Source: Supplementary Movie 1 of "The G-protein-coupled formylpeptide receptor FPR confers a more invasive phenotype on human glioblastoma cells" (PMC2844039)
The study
The authors isolate single-cell clones with and without FPR, a G-protein-coupled chemoattractant receptor, from the human glioblastoma line U-87MG. They also put FPR into an FPR-negative clone (G3), and test what the receptor does in cell behaviour in culture and in tumours in mice.

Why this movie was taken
It is a wound-healing assay comparing two derivatives of clone G3 in the same dish. G3F cells (transfected with FPR) carry the dye CellTracker Green CMFDA; G3M cells (mock-transfected, no FPR) carry CellTracker Red CMPTX. Equal numbers were mixed and grown to confluence, then a gap was scratched with a 1000 µl pipette tip and detached cells were removed. The medium contains 10% human serum. Single-panel confocal time-lapse; green and red are dyes marking cell identity, not receptor level, and yellow is where the two colours overlap. The frame interval, total duration and scale are not given for the movie; the related figure counts cells at 4, 8 and 16 h.

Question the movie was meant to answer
How do the green and red cells behave around the scratched gap over time, and do they differ?

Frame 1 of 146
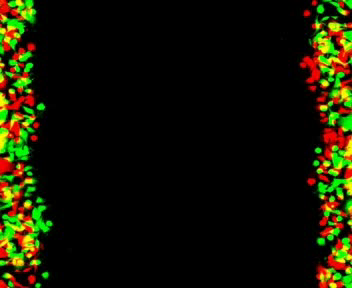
Glioblastoma cells labelled as FPR carriers line a freshly scratched gap and have not visibly begun to enter it. Glioma cells tend to migrate as loosely attached individuals: a cell with free space on one side extends an actin-rich protrusion, grips the substrate and pulls its body forward. FPR could add drive and direction. In other work this Gi-coupled receptor recognises formyl peptides, including those from mitochondria of dead cells [PMC8881469]. Scratched cells might supply such ligands here, but the movie cannot show them. Many CMFDA-labelled G3F cells at the edge are rounded, probably from the scratch or incomplete spreading, while some deeper in are elongated.

G3M cells were meant to be the internal control in the same dish, but the movie holds no separate record of them. Cell for cell, the CMPTX picture is the CMFDA picture turned through half a turn, so the apparent G3M cells of one margin are the G3F cells of the other. Overlap of the two signals is therefore chance superposition, not stacked cells or a third cell type, and a head start for either population cannot be judged. I follow the CMFDA cells and call them G3F on the strength of the label.

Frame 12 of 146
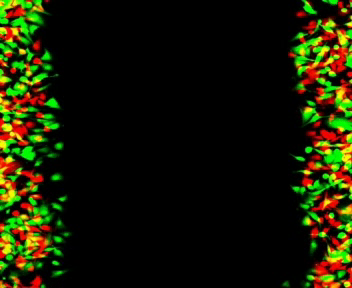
G3F cells at both margins have polarised and begun to crawl into the gap. At the right-hand margin, a rounded G3F cell first draws out into a spindle with a thin process pointing into the open space, and its body then follows. Neighbouring G3F cells flatten into wedges or fans, the shape expected when Rac-driven actin assembly pushes a broad front forward. Both margins advance toward each other by about one and a half cell lengths, which rules out simple drift of the dish. Each time point is held for three or four frames, so the cells appear to move in jumps.

Along the left margin several foremost G3F cells have already separated from their neighbours, so the front loosens as it advances instead of moving as a sheet. FPR signalling could speed polarisation, perhaps through ligands from damaged cells, but re-spreading and serum could be enough. The CMPTX picture cannot decide between them: it repeats the G3F cells of about frames 5 to 7, turned around, so its marks look compact and lag only because they show an earlier moment.

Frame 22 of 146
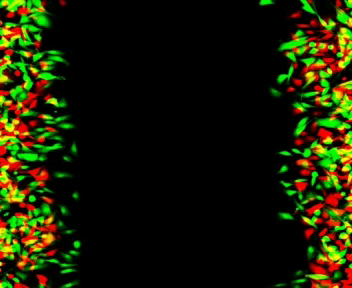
G3F cells carry the front forward by crawling as separate individuals, and it advances by roughly another cell length. Along the left margin many G3F spindles now lie parallel to one another, pointing into the gap, although one of the foremost cells lies along the wound instead. On the right, one G3F cell leaves the edge entirely, and another goes from spindle to a shorter, rounder form and back to an elongated shape without dividing, probably one cycle of protrusion, contraction and renewed protrusion. Low on that margin a G3F cell barely moves despite free space beside it, so readiness to migrate varies within this one population.

Ligand from damaged cells should be richest at the margins, so a simple gradient would not readily draw cells outward. Crowding behind and free space ahead more likely supply direction. In other scratched glioma layers, cells at the margin build polarity toward the wound through locally inhibited GSK-3β [PMC3849364]. The apparent sorting by speed, with CMPTX marks staying behind, is not evidence about G3M cells, because those marks are earlier G3F cells turned around.

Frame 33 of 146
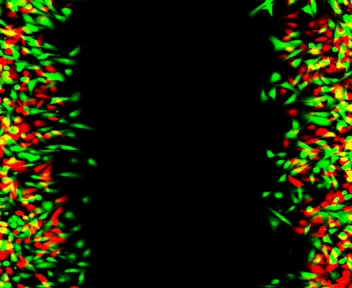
G3F cells keep leaving both margins, some of them with no visible contact to their neighbours. On the left, G3F spindles push further out and a few travel alone. On the right, a slow front-runner is joined by G3F cells leaving the crowd. A bipolar cell nearby becomes a wedge, and the cell at the top sends out several arms, probably competing protrusions before it settles on one direction.

Speed differs widely among cells that carry the same label. Low on the right margin a G3F cell has stalled with open space ahead, while others have travelled several cell lengths, so space alone does not set a cell moving. Uneven FPR level, adhesion or recovery from the scratch could each contribute, and the dye reports none of them.

A G3F cell at the right edge appears to be replaced by two smaller ones, possibly a division, though a second cell arriving from behind would look similar. Whether cells without FPR polarise later cannot be read here: the lengthening CMPTX cells low on the left are G3F cells from the upper right margin at an earlier time.

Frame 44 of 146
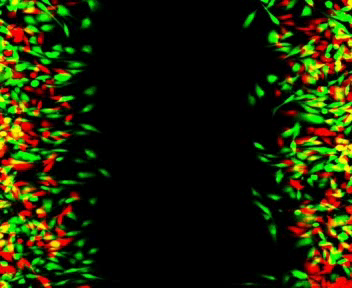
G3F cells keep spreading into the gap as loosely connected individuals, and both fronts advance by roughly a cell length. On the right, a pair of G3F cells pulls further ahead of the layer, which shows that a cell can keep its polarity for a while with almost no neighbours touching it. G3F progress is also uneven: a fan-shaped cell near the top of the right margin contracts into a rounder body without gaining ground, as if its front lost grip or contraction outran protrusion.

The many-armed cell I described at the top separates into two spindles, so it was probably two crossing cells rather than one with competing protrusions.

The variation within G3F cells is real, but a comparison with G3M cells is not possible. The CMPTX cells that seem to face open space without advancing are an earlier, turned image of G3F cells running at half pace. Their slowness says nothing about a cell lacking FPR's drive to PI3K and actin.

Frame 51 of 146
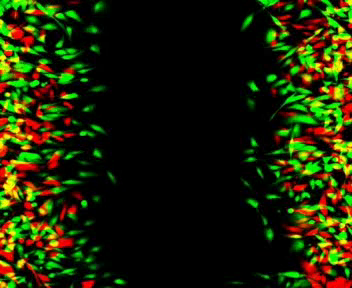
G3F cells continue to migrate ahead as individuals, but some front-runners no longer point straight across the gap. The leader on the left margin advances by less than a cell length as it turns steeply oblique, and several detached G3F cells midway down the right margin now lie nearly parallel to the wound edge. This fits my suggestion that crowding supplies much of the direction: once a cell loses contact with those behind it, its polarity can wander, whereas a strong chemoattractant gradient across the gap should keep cells aligned.

Speed varies within the FPR-labelled population. One G3F cell at the lower end of the left margin covers about two cell lengths, while the spindle at the top of the right margin hardly moves. Two touching G3F cells low on the right separate, consistent with weak adhesion.

Receptor level in each cell is unknown, and no independent FPR-negative cells are shown for comparison, so FPR's share in either speed or persistence stays open.

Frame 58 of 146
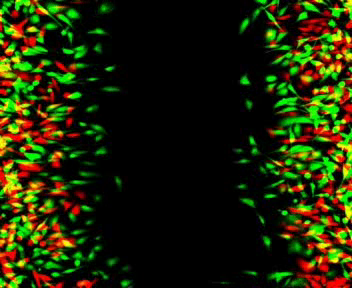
G3F cells still move out singly, and several show how they leave the crowd: a thin process extends first, then the body follows. Midway down the right margin, a G3F cell follows its process by about one cell length to join the detached pair ahead. High on the left margin, another advances similarly after extending a fine tip. Actin assembly probably drives the process outward, with adhesion at its front and myosin contraction behind pulling the body after it.

Not every process succeeds. Just above that departing right-margin cell, a G3F cell pushes out a very long process, then retracts it and becomes broader, possibly because the tip did not anchor.

One oblique G3F cell on the right realigns across the gap while the left leader stays steeply angled and gains little. The loss of direction I described is therefore reversible in some cells, so a weak outward cue cannot be excluded. The CMPTX cell that lengthens at the right edge is an earlier G3F cell from the left margin, turned around, and adds no G3M behaviour.

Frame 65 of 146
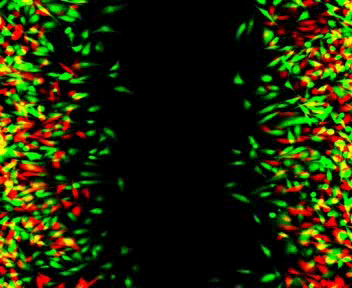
G3F cells keep feeding the advance from behind, so the front grows by recruitment as well as by its pioneers crawling. Midway down the right margin, two broad G3F cells narrow into parallel spindles and move out by roughly a cell length, presumably as protrusion outpaces retraction of their rears. High on the left margin, a trailing spindle draws level with a front-runner that has turned oblique, while the G3F cell ahead of both keeps advancing. At the top of the right margin, a second G3F cell comes alongside the first.

The steeply angled left leader still gains little, and a G3F cell low on the right slides along the wound rather than into it. Pioneers stall or wander while followers gain, which again fits crowding more than a strong cue across the gap.

The CMPTX marks that gain part of a cell length beside these spindles repeat G3F cells from an earlier time at the opposite margin, so they do not show G3M cells following.

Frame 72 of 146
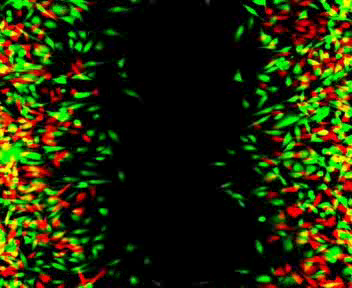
G3F cells hold the far front by taking turns in the lead. Midway down the right margin, one advances by more than a cell length to become the local leader, and a cell behind the oblique pair seems to catch up with it. The steep left leader mainly moves along the wound, and the triangular G3F cell on the right barely gains ground. Sustained crawling, turning and pausing therefore coexist among neighbours in the same medium and with the same label, which points to cell-by-cell control of polarity and adhesion more than to one shared cue across the gap. High on the left the spindles that drew level stay near the front, so recruitment continues to replace pioneers that wander.

At this time point the CMPTX marks start moving nearly as fast as G3F cells, abruptly and at both margins at once. G3M cells have not woken up: the turned copy of earlier G3F frames, which had advanced at half pace, now runs at full pace. The apparent G3M cell emerging ahead of a G3F cell on the left belongs to that copy, so it cannot show cells crawling over one another.

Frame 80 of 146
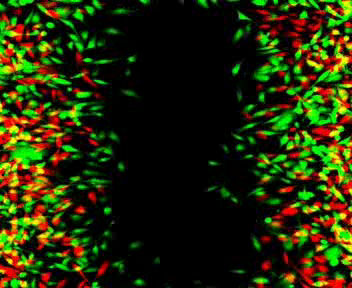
G3F cells are still closing the gap, with the lead passing between neighbours. Of the oblique right-hand group, the foremost moves ahead by about a cell length to share the local lead; the next shortens and broadens, probably through contraction that gathers its rear before another protrusion. The triangular G3F cell becomes a spindle almost parallel to the wound, and the steep left leader slides along the edge. Losing contact behind still seems to weaken direction, although receptor level and adhesion may also vary between cells. A migrating cell with equal free space on several sides has little reason to choose the direction straight across.

G3M cells cannot be said to be gaining ground. The CMPTX marks that advance beside the right-hand spindles and low on that margin repeat G3F cells from about frames 44 to 46, turned around. Their advance tells us only that the G3F cells were advancing then, at the opposite margin.

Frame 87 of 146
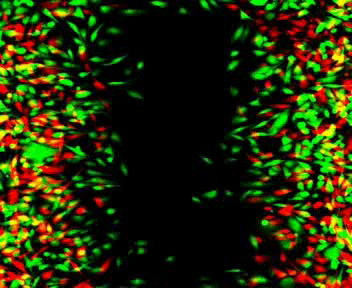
G3F pioneers now show that lost direction can be regained. The group midway down the right margin, which earlier lay oblique or along the wound, spreads into a loose file, with its two foremost cells advancing into open space. Another leader just above turns oblique and gains less, so polarity is still being remade cell by cell. My contact-loss explanation is therefore incomplete: some detached cells persist well without neighbours behind.

Recruitment also continues. Low on the left margin, a trailing G3F cell draws into an oblique spindle and catches up with a front-runner, so the new pair there looks like convergence rather than division. High on that margin, two G3F spindles extend outward and follow their processes.

The CMPTX cell high on the left that gains ground while shortening is a G3F cell of the lower right margin at an earlier time, seen turned around. Whether FPR adds drive to this machinery remains untested here.

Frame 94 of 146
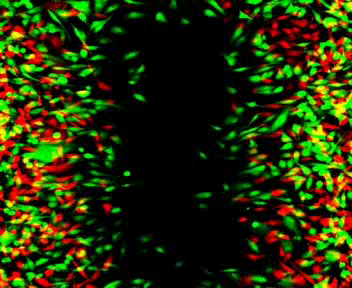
The most advanced G3F cells are now alternating between crawling and pausing, while others replace them at the front. The steep left leader loses its spindle shape and becomes small, round and bright. It has probably retracted its adhesions, perhaps to enter mitosis, though no daughters are visible and stress or partial detachment could look the same. High on that margin, two G3F spindles gain about a cell length and close on the pioneers ahead.

On the right, the file's foremost G3F cell loses its lead as the larger cell behind draws level beside it, whereas just above, another G3F cell extends out into open space. Persistence thus still varies from cell to cell, and the front advances because several cells share the work, not because one keeps going.

The CMPTX marks at the right edge repeat earlier G3F cells turned around, so their emergence from overlap shows neither G3M entry nor one cell crossing another.

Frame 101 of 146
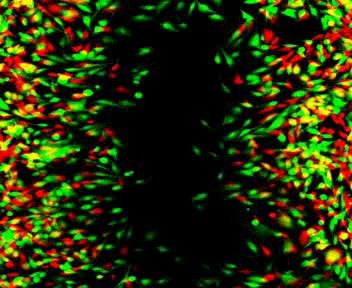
G3F pioneers keep switching between rounding and crawling, while cells behind them close up. On the left, the steep leader that had rounded lengthens again and gains a small, paler projection at its tip. That favours temporary retraction and re-spreading over irreversible detachment, though a very unequal-looking division cannot be excluded. The G3F cell behind it, which carried a long fine process, passes it by about a cell length as the process shortens, consistent with the body following its anchored tip. Higher up, another oblique G3F front-runner rounds and halts; mitosis is possible, but no daughters are visible.

On the right, the file's upper G3F leader turns and advances, and near the top one branched shape resolves into two G3F cells, either a division or two overlapping cells parting.

No G3M cell is shown moving out. At this time point the CMPTX copy of earlier G3F frames is laid down without its half turn, so its marks change place everywhere at once. They now fall close to the present G3F cells, and this makes the extra overlap in the crowd.

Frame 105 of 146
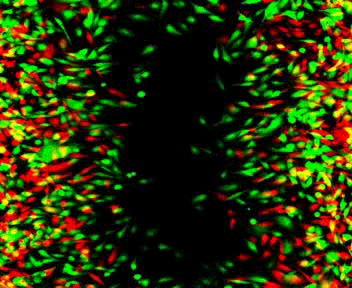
The G3F pioneers are mostly holding position over a single time step, with small gains by some cells, so the far front changes little. On the left, the G3F cell behind the former steep leader keeps edging past it, while the high front-runner that rounded stays round without visible daughters. A cell that stays round for longer than a contraction cycle is more likely to be preparing to divide, but stress would also hold it round. The former leader now looks two-lobed, which leaves division possible but also fits re-spreading.

Many CMPTX marks change place and much of the overlap in the crowd disappears at once, because the copied G3F picture returns to its turned position. G3M cells have therefore not appeared along the right edge, and neither the earlier overlap nor its loss says anything about cells stacking or crawling over one another. G3F cells still occupy the farthest positions, which shows that they can cross, not that FPR is what lets them.

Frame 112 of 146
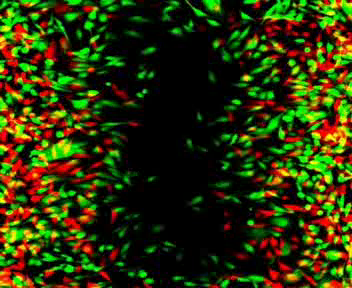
Division now probably adds to the G3F front, alongside migration. High on the left margin, the front-runner that had rounded and halted is replaced by two smaller cells lying side by side, after about four time points as a round cell. Rounding, a pause and then paired small cells fit mitosis better than simple retraction, although the dye does not show chromosomes. A pause by a pioneer may therefore sometimes mean that the cell has stopped crawling to divide, rather than lost drive.

Crawling continues around it. The G3F cell that passed the former steep leader gains part of a cell length as its body shortens, and a lone G3F cell high on the right moves outward. The file's leader turns more along the wound and gains little. At the lower end of the gap, G3F cells form a sparse chain almost joining the margins.

The CMPTX mark that advances midway down the left margin is a G3F cell from the right margin at an earlier time, turned around, so it is no sign of a G3M cell leading.

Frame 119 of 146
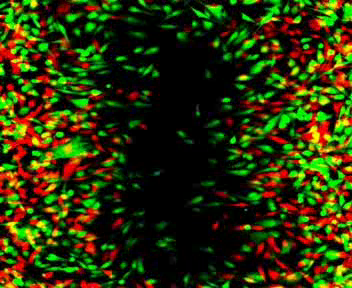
G3F cells show the crawling cycle completing on both sides of the gap. Midway down the left margin, a long G3F spindle draws its body forward by more than a cell length, until a short, broad cell sits near where its tip had been. Its anchored front probably held while the rear retracted. On the right, the file's leader swings back toward the open space and advances by about a cell length, and its follower closes up behind. Its turn along the wound was therefore another temporary loss of direction.

High on the left, the small pair lengthens again and edges outward, consistent with daughters re-spreading after division, though partly updated image patches leave their identities uncertain.

G3F cells hold the farthest positions, and the centre of the wound remains open. The CMPTX mark entering low on the right repeats an earlier G3F cell of the upper left margin, turned around, so motility without FPR is not shown.

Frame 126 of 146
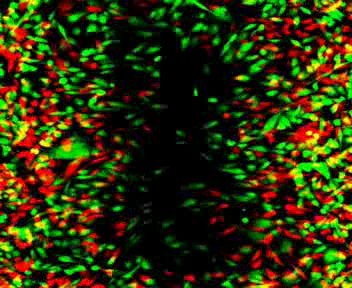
G3F cells still lead into the opening, one at a time. On the right, one moves about a cell length into free space, while the nearby cell that lay along the wound shortens and shifts along the gap, so speed and direction remain separable: a cell can move well and still not help to close the wound. High on the left, a G3F spindle moves further out. The centre of the wound is still open apart from a few faint cells, whose dim images update only in patches and may lag behind their true positions.

The CMPTX marks now lying in the middle at the lower end are not G3M cells that crossed. They are the turned image of G3F cells that had already entered the middle at the upper end by about frames 90 to 93, and the elongated CMPTX mark gaining ground low on the right has the same kind of origin. These marks therefore do not show FPR to be either dispensable or useful for crossing.

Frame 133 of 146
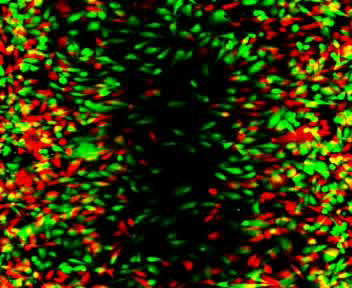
G3F cells are now closing the gap as a sparse network of individuals rather than as joined sheets. Separate G3F spindles lie through the middle of the wound, mostly pointing across it, and at the upper end those from the two margins almost intermingle. My last note called the central wound open, but several of these cells were already faintly present. They become clear as the image refreshes, so they probably crossed earlier and the apparent surge is not a real burst of speed.

Behind the left margin, a large diffuse G3F mass moves toward the gap by about another cell length. It has been travelling this way since it entered from the edge of the field at about frame 70, roughly four times as fast as the crowd around it. That is too fast to be simple filling of opened space; it may be an aggregate riding over the layer, or attached cells moving together.

The CMPTX group that seems to stay put beside it belongs to the turned copy of earlier G3F frames, so it gives no contrast between G3F and G3M cells.

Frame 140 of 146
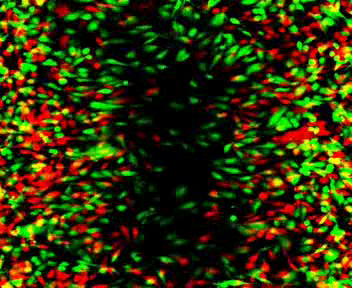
G3F cells already in the middle of the wound mostly hold position or change shape, while the sides close in slowly behind them. The scattered central spindles barely shift despite free space around them, though only two time steps pass and their dim images update incompletely. With few neighbours and probably little outward cue, they may be reorienting in place. Near the top, one broadens into a wedge, as if making a wider protrusion. The step into this frame is also about half the usual size everywhere at once, so part of the slowing probably comes from the playback.

Low on the right, a compact round G3F cell stands clear of a larger diffuse one. It has been round and bright since about frame 29 while moving toward the gap by several cell lengths, so preparation for division is unlikely; a loosely attached cell carried by, or gliding over, its neighbours fits better.

The diffuse G3F mass on the left advances by about another cell length, step by step rather than in one refresh. The gains of CMPTX marks are those of earlier G3F cells, turned around.

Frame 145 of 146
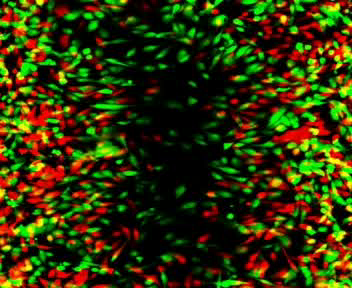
The wound is still only partly closed, and G3F cells in its middle mostly reshape without travelling far. The wedge-like cell near the top stays broad, its neighbours barely shift, and a spindle just above lengthens across the gap. High on the left margin, another G3F cell narrows as its front extends slightly, probably through actin-driven protrusion. The compact G3F cell low on the right is still round with no daughters, and still edges forward, which again argues against mitosis.

The pause should not be read as fatigue. Only one step separates this frame from the last, and it too is about half the usual size across the whole field, so the playback probably covers less time. The diffuse G3F mass on the left also advances only slightly.

G3F cells form a thin bridge across the centre, strongest at the upper end. The CMPTX marks at the sides and lower end repeat G3F cells from about frames 105 to 107, turned around. Their smaller number in the centre reflects that earlier moment, and gives no evidence that G3M cells lag or that FPR enhances migration.

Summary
Scratching gave CMFDA-labelled G3F cells free space, and they crawled into it mainly as separate spindles and wedges rather than joined sheets. Only frame numbers are available for timing, and each of about 42 time points is held for three or four frames. By frame 12 the edge cells had polarised and advanced about one and a half cell lengths. Front-runners detached by frames 22 to 44, and some turned along the wound by frame 51. Trailing cells then followed (frames 58–87) while pioneers paused, rounded or realigned, and one probable division added cells at frame 112. The clear space between the dense margins fell from nearly four-fifths of the field's width to roughly three-tenths by frame 133. At frame 145 the wound was sparsely bridged but not closed. Actin-driven protrusion and rear contraction probably powered the crawling, and crowding probably supplied some direction.

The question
The movie does not answer it. G3F cells enter the gap and partly bridge it, but the CMPTX picture is no independent record of G3M cells. At every time point it is the CMFDA picture turned through half a turn, taken from the same moment at frame 1 and from earlier moments afterwards: at half pace up to about frame 69, then ten time points behind (unturned at frames 101–104), and about eleven behind at the end. The apparent G3M lag, the later G3M "acceleration" and their entry at the lower end all follow from that delay. The movie cannot tell how it arose, and only the labels say which population the visible cells are. It therefore neither supports nor refutes an FPR advantage; that needs the original two-channel recording or a repeat with dye swap and receptor blocker.

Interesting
1. Detached G3F cells vary in persistence: some turn along the wound by frame 51, and several realign by frame 87. Contact with cells behind may stabilise polarity, but some detached cells persist well. The turning is fairly certain, the cause is not. Track single cells with an FPR reporter, with and without an FPR antagonist or uniform ligand.

2. G3F cells' drift toward the gap falls by about half between the first ten time steps (frames 1–33) and those of frames 105–137, before the still slower final steps, which are probably a playback effect. Falling crowding behind, fewer cells at the edge or fading cues could explain it; an uneven imaging interval cannot be excluded. Confidence is moderate. Vary cell density and rescratch late, with timed frames.

3. A large diffuse G3F mass behind the left margin moves steadily toward the gap from about frame 70 to 145, covering about eight cell lengths at roughly four times the speed of the crowd. A small round cell low on the right also travels several cell lengths without spreading. Both may ride over the layer instead of crawling on the dish. Confidence in the movement is fair, in the mechanism low. Use three-dimensional imaging with nuclear labels, then perturb cadherins.

